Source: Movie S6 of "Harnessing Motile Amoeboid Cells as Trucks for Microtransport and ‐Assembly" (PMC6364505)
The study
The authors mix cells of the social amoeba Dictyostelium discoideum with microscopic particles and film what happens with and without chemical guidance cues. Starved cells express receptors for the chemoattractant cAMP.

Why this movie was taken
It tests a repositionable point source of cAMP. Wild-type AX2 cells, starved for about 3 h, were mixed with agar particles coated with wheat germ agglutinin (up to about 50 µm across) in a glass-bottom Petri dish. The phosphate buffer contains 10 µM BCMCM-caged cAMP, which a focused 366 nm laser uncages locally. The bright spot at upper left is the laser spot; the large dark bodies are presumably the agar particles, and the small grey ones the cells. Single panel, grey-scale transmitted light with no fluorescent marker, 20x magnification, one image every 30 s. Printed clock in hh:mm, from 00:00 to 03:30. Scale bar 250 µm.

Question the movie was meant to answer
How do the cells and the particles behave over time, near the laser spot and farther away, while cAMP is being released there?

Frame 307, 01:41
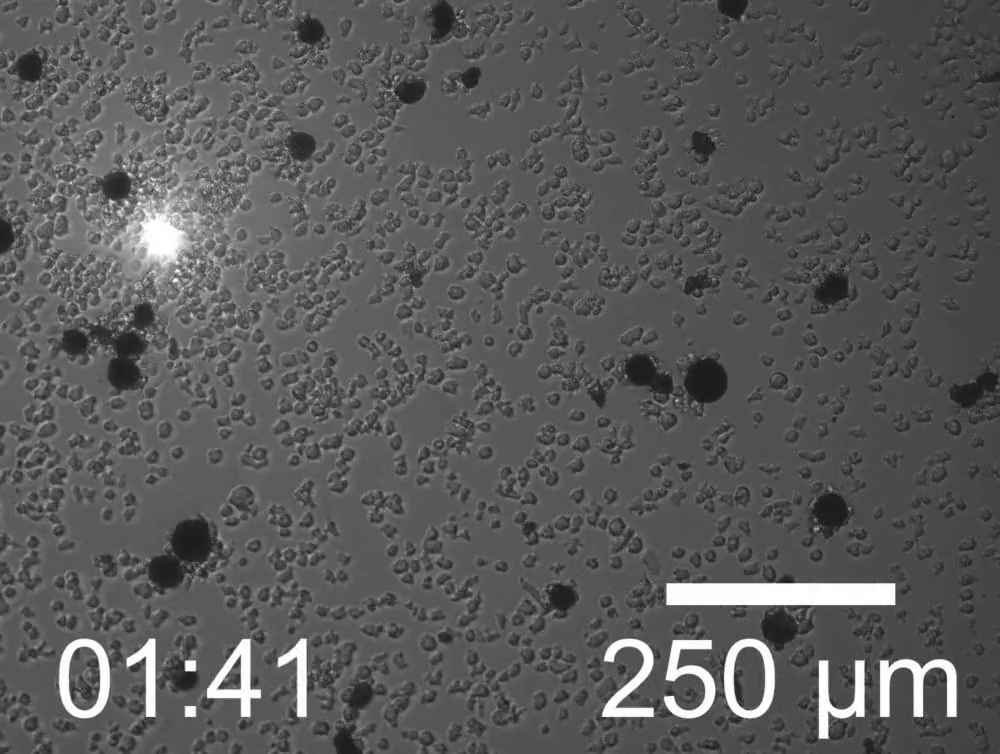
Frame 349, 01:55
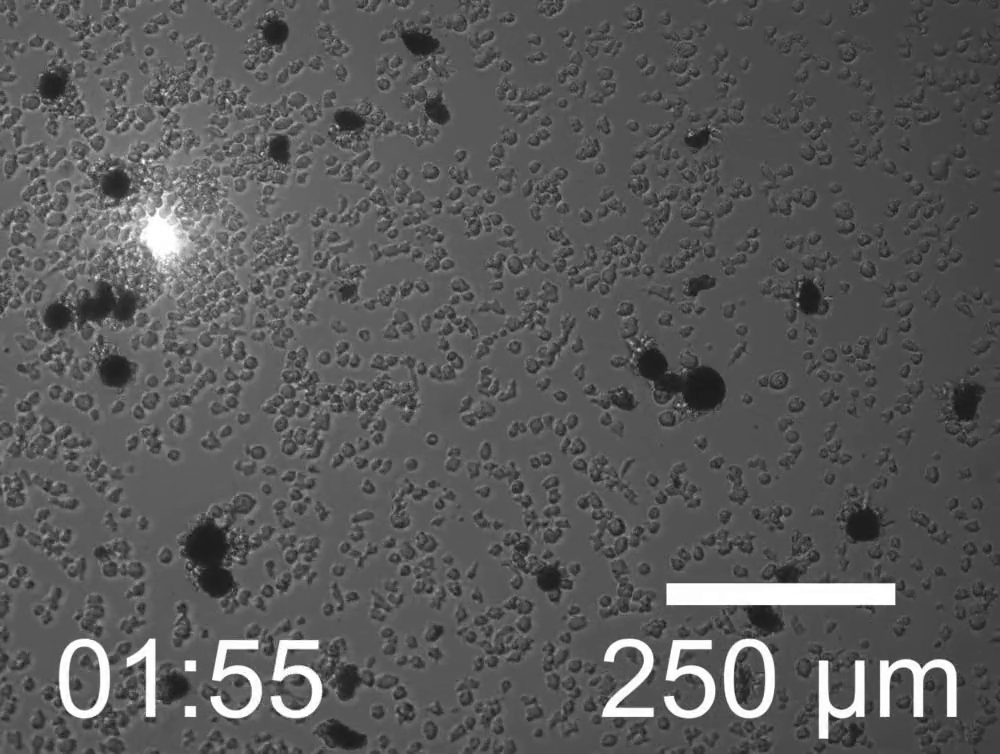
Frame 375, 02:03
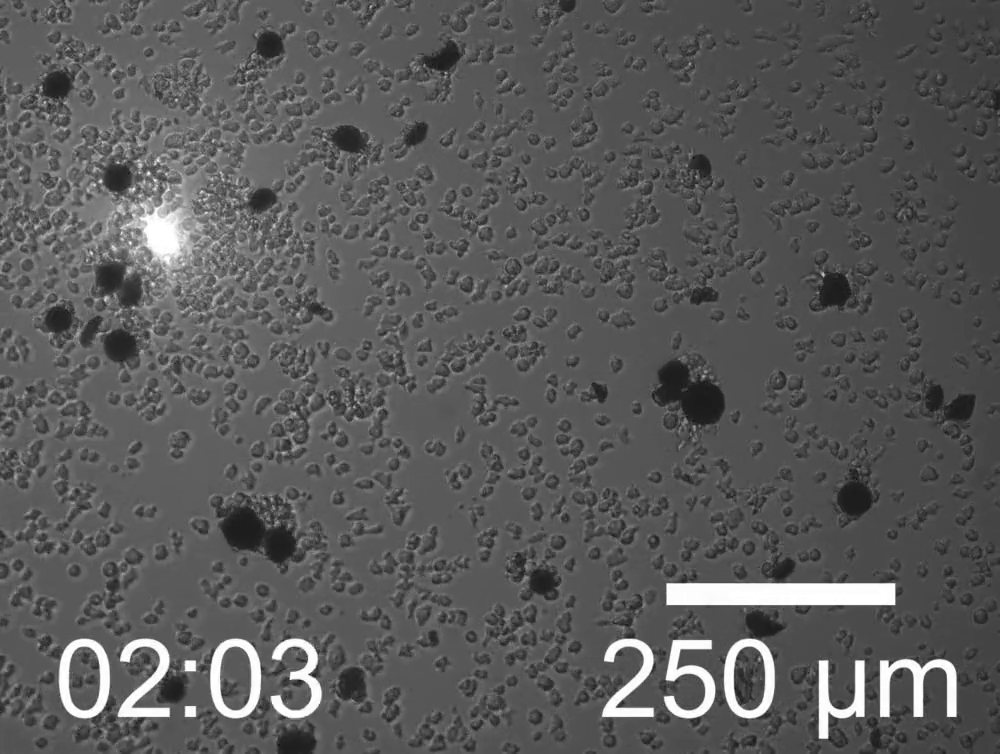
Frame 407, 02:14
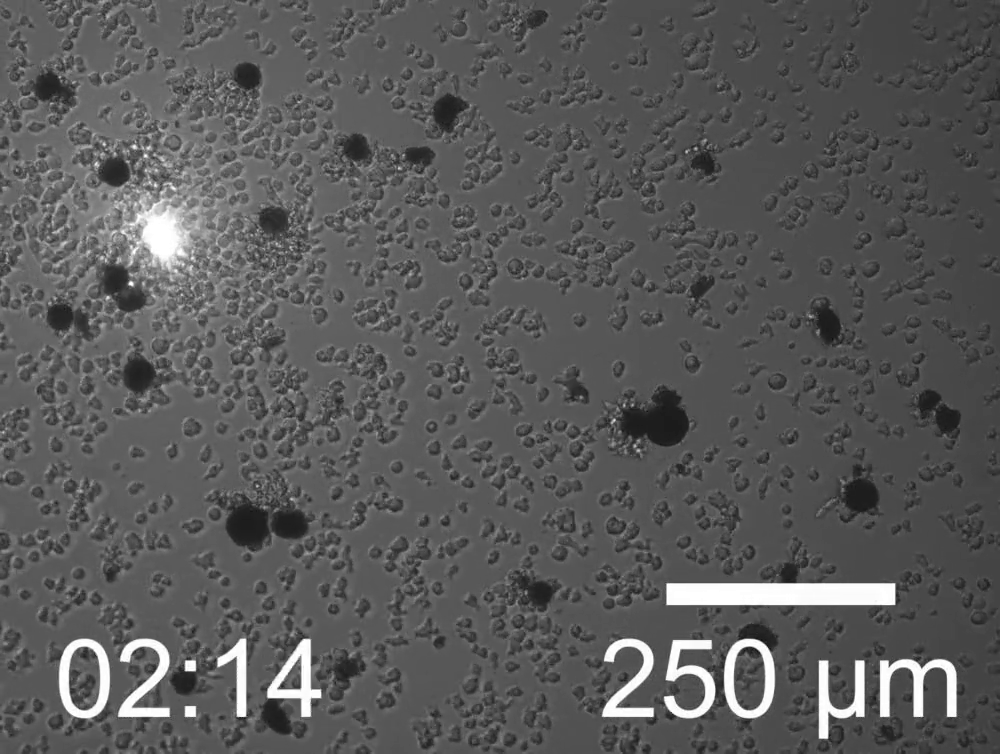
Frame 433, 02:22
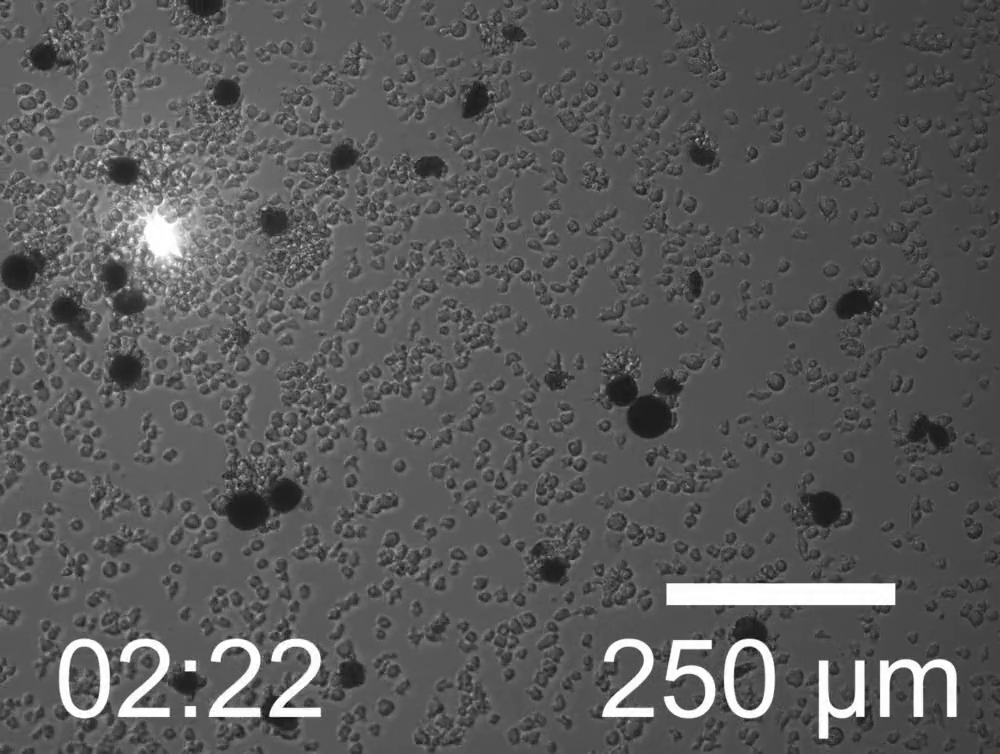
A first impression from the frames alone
The cell clump behaves like a motor fixed to the pair, so the direction of travel follows pair rotation rather than the cAMP source directly. Seen: from about 01:41 the dense clump stays on the same side of the line joining the two particles, in or beside their notch, while the whole composite turns. The smaller partner goes from lower left of the larger (01:36) to below (01:54), right (02:00-02:12) and upper right (02:31), roughly 160 degrees. It then turns back to lower right or below by 03:30, roughly 110 degrees; both angles are read by eye from the contact sheets. Travel follows the clump: outward and sideways when it faces away from the source (01:36-01:55), inward when it faces the source (02:22-03:01), and right and upward when it faces right (03:10-03:30). At 03:20-03:30 the clump lies about 90 degrees off the source direction, which corrects note 18. The pair is nearly still at 02:03-02:20 although its clump faces inward, so the clump's position sets direction better than speed. Inference: cells and two loads form one composite self-propelled body steered by slow torque, with cAMP acting partly by turning it.

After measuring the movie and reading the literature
One bead pair travels toward its cell clump
In one pair of touching beads, a clump of amoebae stayed on one side while the pair turned by more than 100 degrees each way, and the beads moved toward that side even when it did not face the chemical lure; whether the clump causes this is untested.

Limits first. This is one bead pair in one movie. Traction forces and cell identities cannot be read, so what steers is untested. The test of the proposed cAMP turning came out against it.

What is seen: two agar beads lower left of the cAMP laser spot touch at about 01:30 and stay joined. Amoebae gather in the notch on one flank and grow into a dense clump. The pair turns 170° one way until 02:31 and about 111-116° back. The clump stays on the same side of the line joining the beads, block means +79° to +123° in the pair's frame. It is not rigid: the slope of clump bearing on pair axis is 0.80 overall but 0.44 in the last hour, and the clump grows about eightfold by recruiting cells.

Travel follows the clump better than the source. In 10-minute windows the cosine is 0.94 against 0.52, with the clump better in 9 of 12, and in 5 of 5 where the two cues clearly differ. In the middle hour they coincide and the clump wins only about half the time. The evidence is therefore the start, when clump and travel pointed right and the source up, and the end, when both were about 45-55° off the source.

Two controls weaken the motor reading. The pair's own normal predicts travel as well as the clump does (0.94 against 0.93), and simple persistence reaches 0.84, tying with the clump at five minutes when the clump is off-source. In the first half the clump leads velocity by 5-8 minutes, which favours towing over sweeping cells up; in the second half the lead is nearly flat. Neighbouring cell density also points along travel, 0.65 overall, so attraction to other cells is not excluded.

Towing by a notch-held clump remains the best account, inferred, about 65%. There is one source-ward swing near 01:54-02:00, but afterwards rotation does not reduce the clump-source error and later goes away from the source.

Generality is weak: of three other loads, one agrees, one is partial with its clump walking round the load, and one disagrees. An automatic survey gives only 0.29 against 0.19. Three other movies have no comparable pair.

The source paper reports dragging toward the spot and clusters at object edges, nothing on this pair's turning (Figures 1-3). Body-fixed drivers on beads and load rotation behind steering pullers are known in bacteria and ants. What is new is a single measured crawling-cell example. Labelled clumps on many dimers, with and without cAMP, would decide it.

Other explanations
1. Pair orientation or simple persistence sets heading and the clump only marks the front. Pair normal is as good as clump; persistence is lower but close at 5 min. Not excluded, about 35% as a sufficient description.
2. Attraction to neighbouring cell groups. A crude neighbour-density bearing has cosine 0.65 with travel overall, 0.72 early and 0.99 late, though it includes the crowd near the spot. It is worse than the clump overall but explains the late segment. About 35%, compatible with towing; no cAMP readout.
3. Snow-plough: cells swept up in front. For: clump grows with travel. Against: in 275-430 the clump leads velocity. About 15%.
4. Ordinary chemotaxis of the clump to the spot. Fits frames 420-550 (clump 106°, source 109°, travel 118°); fails in the early and late segments. About 10% as the whole account.
5. Geometry: a dimer notch has two sides, so a clump that does not cross must look fixed near ±90°. Very likely contributes.
6. Drift or tracking artefact: excluded.

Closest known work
Nearest in system: PMC6364505 (source, opened): cell clusters at object edges carry loads up a cAMP gradient; no orientation analysis.
Nearest in mechanism: PMC5604384 (opened, passages): bacteria-driven microbeads modelled with attached bacteria that keep position and turn rigidly with the bead; differs in swimmers and 2 µm beads.
PMC4525283 (opened, passages): ants at the leading edge pull, and when they steer, the load rotates so they end up at its leading edge; different organism and scale.
PMC2913244, PMC4930173: search listing only, collective chemotaxis without loads.
Left as new: one measured crawling-cell case in which a two-bead load and its flank clump turn together and travel off the source direction. Searches 23, 24, 27-30, 32-34 found no such report; they cover open titles and abstracts only.

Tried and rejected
A coarse contrast mask ran into free cells; replaced by fine Laplacian texture. Automatic test on all isolated loads (313 windows, 30 tracks): clump cosine 0.29, source 0.19, clump better in 58%; with clump over 60° off source 0.18 against 0.02 (94 windows, 23 tracks). Masks are crude, but this does not support generality. A cleaner generic mask recovered the pair (0.85 against 0.58); ex-trio bead 0.75 against 0.53; top composite 0.17 against -0.11 (0.56 against -0.06 off-source); big single bead -0.06 against 0.30, and -0.02 against 0.75 off-source; a fifth seed failed. Cell-by-cell tracking inside the clump was not attempted numerically; at 39 s sampling the sheets do not allow identities to be followed.

